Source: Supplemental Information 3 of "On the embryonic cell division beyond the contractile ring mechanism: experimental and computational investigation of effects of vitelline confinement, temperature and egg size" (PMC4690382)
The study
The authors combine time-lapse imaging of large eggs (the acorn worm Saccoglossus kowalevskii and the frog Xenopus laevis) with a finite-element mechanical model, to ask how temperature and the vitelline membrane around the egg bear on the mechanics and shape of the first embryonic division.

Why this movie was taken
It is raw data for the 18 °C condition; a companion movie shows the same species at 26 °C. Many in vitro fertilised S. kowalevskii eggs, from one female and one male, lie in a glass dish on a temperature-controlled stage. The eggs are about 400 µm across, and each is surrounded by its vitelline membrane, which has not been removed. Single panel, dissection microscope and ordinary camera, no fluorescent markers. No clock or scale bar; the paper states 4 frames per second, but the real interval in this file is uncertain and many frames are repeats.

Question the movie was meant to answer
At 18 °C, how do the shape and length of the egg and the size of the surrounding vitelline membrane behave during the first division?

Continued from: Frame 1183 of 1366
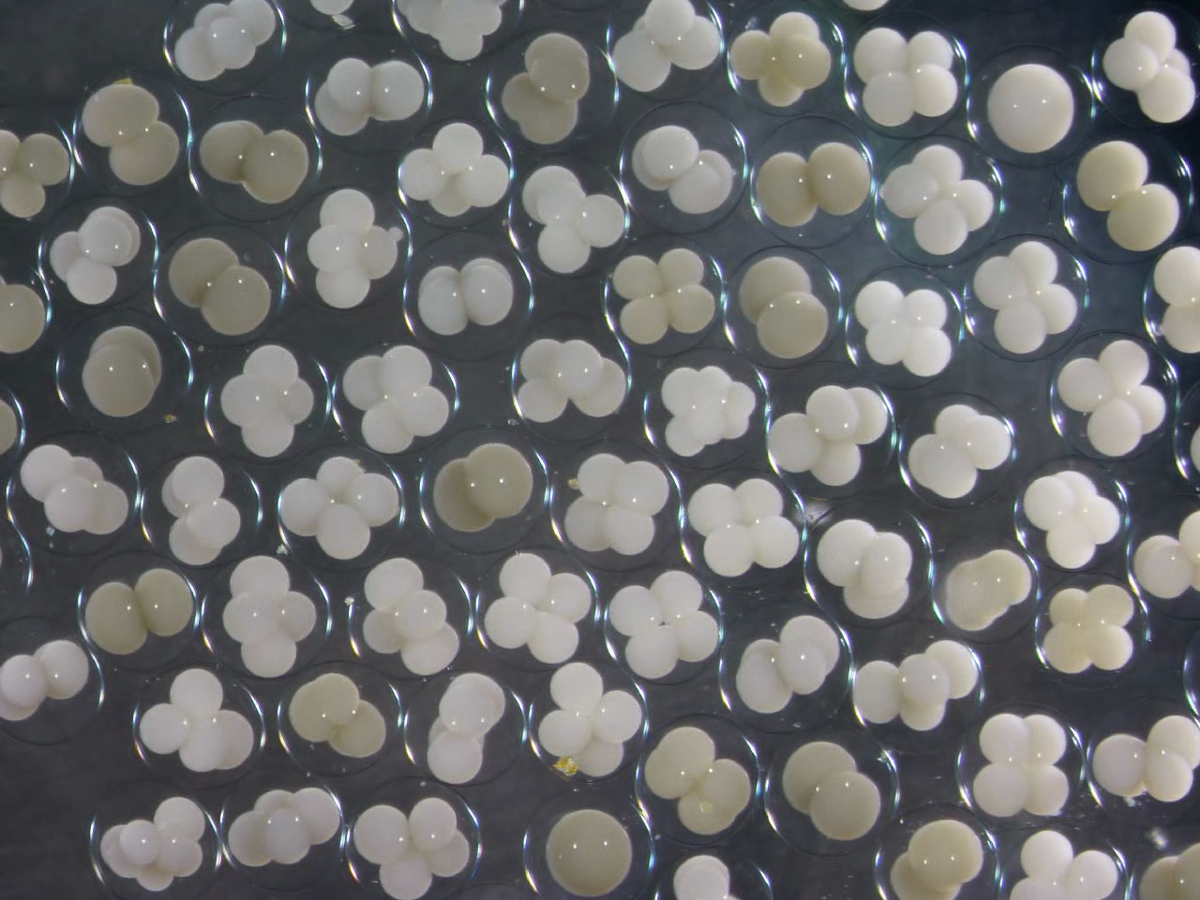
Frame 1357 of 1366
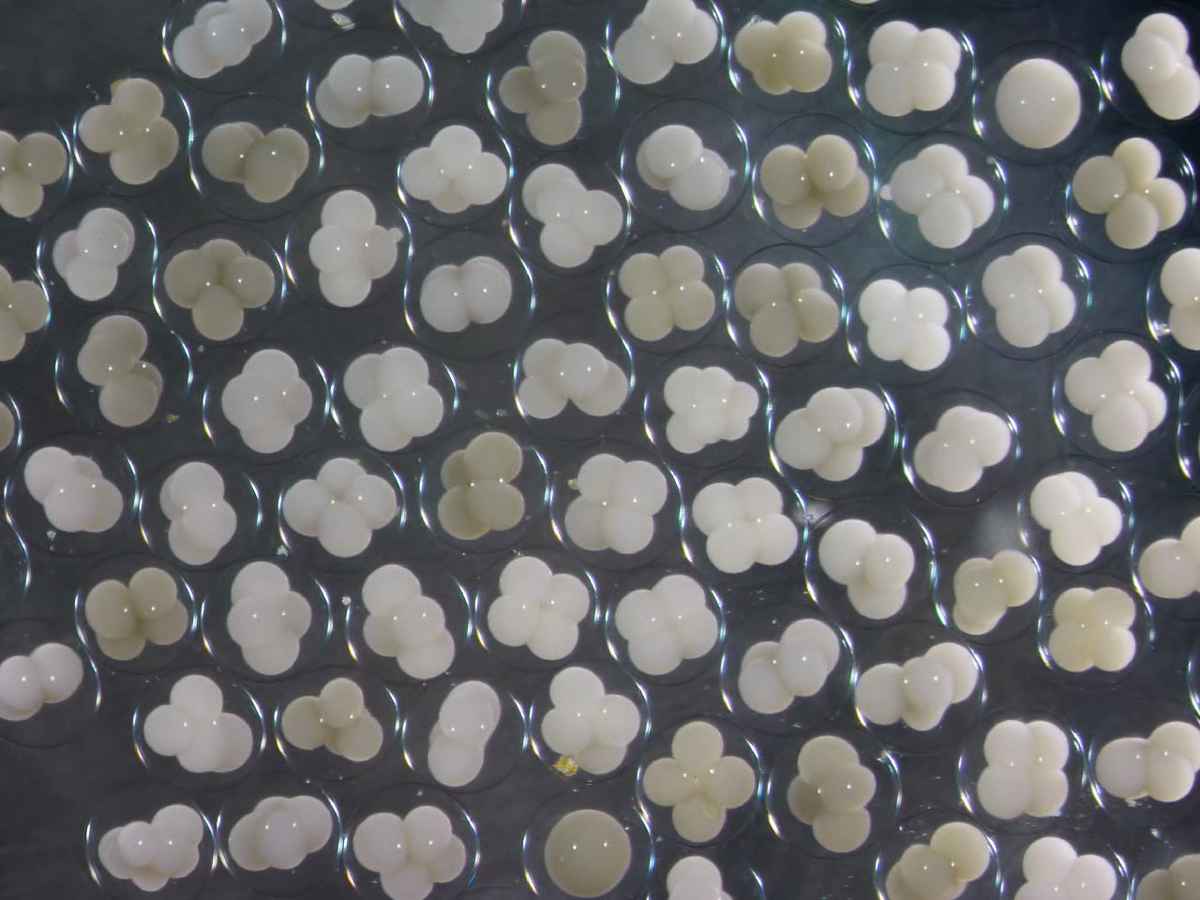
The dull cohort has now carried out most of its second cleavage while the pale embryos relax after theirs. In the dull pair near the upper right edge, the lower sister furrows first, by about frame 1210, and the upper follows by about frame 1225, giving four blastomeres by about frame 1240. The same slight sister lag seen in pale embryos therefore recurs in the late cohort. Most other dull pairs now show three or four cells, so the delay persisted without blocking a second cycle.

Many pale four-celled embryos broaden their contacts and shallow their clefts, repeating the settling seen after first cleavage, probably as cortical tension falls and adhesion gains. The gap in the embryo below the field's centre has closed, so I was probably wrong to suggest an early cleavage cavity; it was more likely a transient space between rounded cells.

The vitelline membranes are now about 11 per cent wider than at the start; their widening has slowed through the second cycle. The two round eggs remain uncleaved, and no clear third furrows appear.

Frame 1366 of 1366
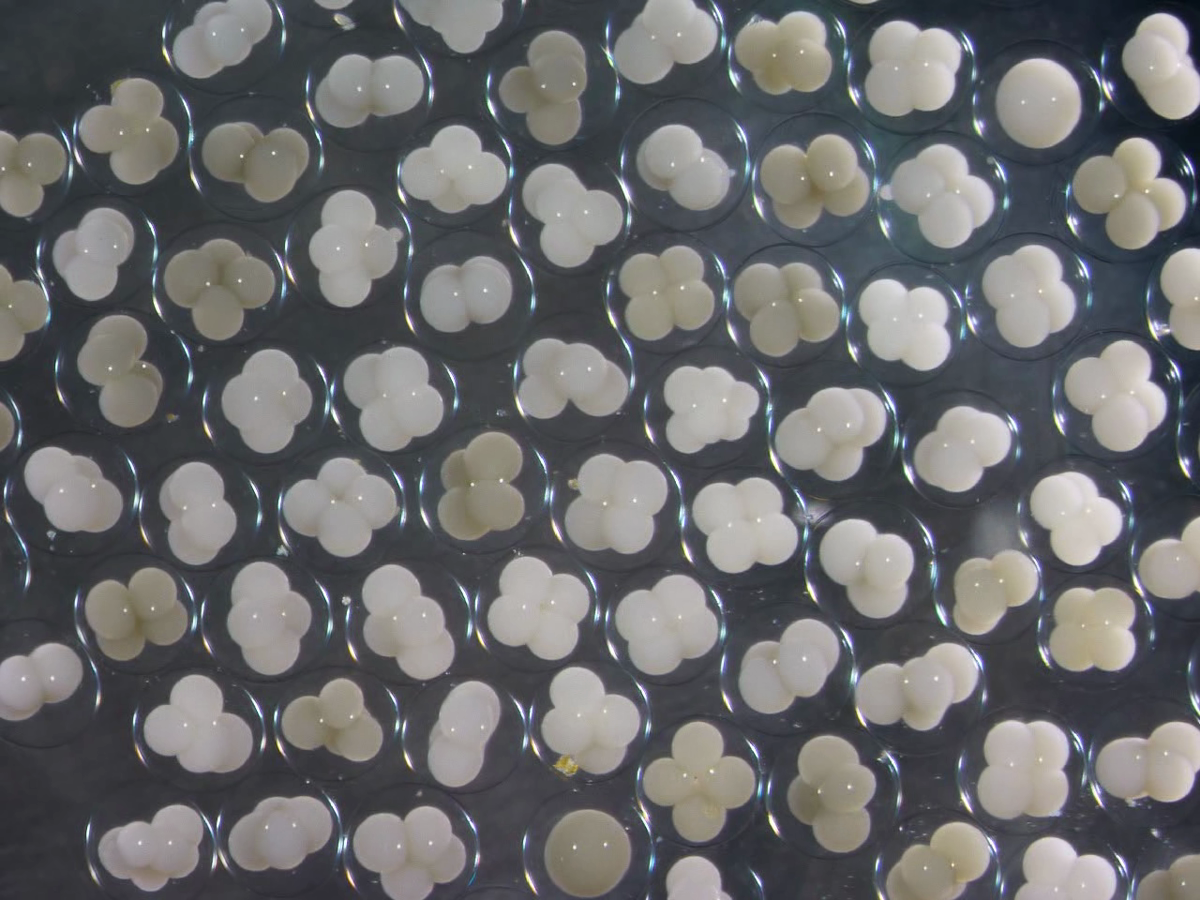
The embryos did not visibly change over these last nine frames: the blastomeres keep the same contacts and clefts, and no new furrow starts. That is expected, because rounding, furrowing and settling have each taken tens to hundreds of frames here, and several of these frames are repeats.

The recording therefore ends with most pale embryos four-celled and relaxed, probably in a low-tension phase before third cleavage, and the dull cohort finishing or just past its second. The two round eggs never cleaved, so whether they were unfertilised or arrested stays open.

For the question asked, the embryos lengthened by about a quarter during first division and shortened again as sisters settled, inside vitelline membranes that widened slowly throughout, by about 11 per cent in diameter. The membrane therefore gives the dividing cell more room and does not shrink to drive the shortening. It widened around the two uncleaved eggs too, so division does not appear to cause it; fluid entering the perivitelline space is a likelier source. Whether the membrane resists lengthening where ends come close would need comparison with membrane-free embryos.

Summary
These yolky acorn worm eggs divide by cutting a furrow through the cell, probably by actomyosin contraction, inside a fluid-filled space bounded by the vitelline membrane. The pale embryos began first cleavage at about frames 115–172, with the furrow entering from one side, and most were two-celled by frame 319. Their sisters rounded (about frame 490), settled into broad contacts (664) and rounded again (750–835). Second cleavage began at about frames 860–905, giving many four-celled embryos by 1012–1183, which then relaxed. Dull embryos ran the same sequence later: first cleavage mostly between frames 319 and 490, second between about 1093 and 1357. Cyclic cortical tension working against adhesion probably drives the rounding and settling. Three embryos split into three or more lobes at first cleavage, and two eggs never cleaved. The vitelline membranes widened slowly throughout. Real durations are uncertain because the frame interval is.

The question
Partly. During first division, eggs go from round (frame 1) through one-sided notches (172) to two-lobed pairs typically a quarter, and in the longer ones a third, longer than the egg (319, 490). They shorten as sisters settle: pale pairs by only a few per cent (664), dull ones from about 27 to 14 per cent longer than the egg (835).

The membranes widened by about 3 per cent by frame 319, 5–6 by 490, 8–9 by 835 and 11 by 1366, both in their own diameters and in the spacing of touching envelopes. An uncleaved egg kept its diameter within about 1 per cent, so magnification did not change. Envelopes around both uncleaved eggs widened too, so the dividing cell does not seem to stretch them; perivitelline fluid uptake is a guess. The membrane therefore dilates modestly, making room. Whether it still resists elongation needs membrane-free controls.

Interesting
1. Dull embryos cleave later than pale ones, from one female and one male (frames 319, 835, 1366). Dullness may mark egg maturity or cytoplasmic state at fertilisation. The link is clear here, the cause unknown. Sort eggs by brightness, fertilise them together, and time sperm entry and nuclear breakdown.

2. Sister contacts narrow and broaden once per cycle, with the cohorts out of phase in one dish (490–835). Each embryo's cell cycle probably sets cortical tension; I am fairly confident of the rhythm, less of the mechanism. Measure tension by micropipette aspiration, and block mitotic entry or myosin activity with and without the membrane.

3. Some embryos split into several lobes at once (319), and the lobes divide again (from about 860). Polyspermy with extra centrosomes is plausible but unproven; failed earlier divisions could look similar. Stain DNA and centrosomes, and vary sperm concentration.

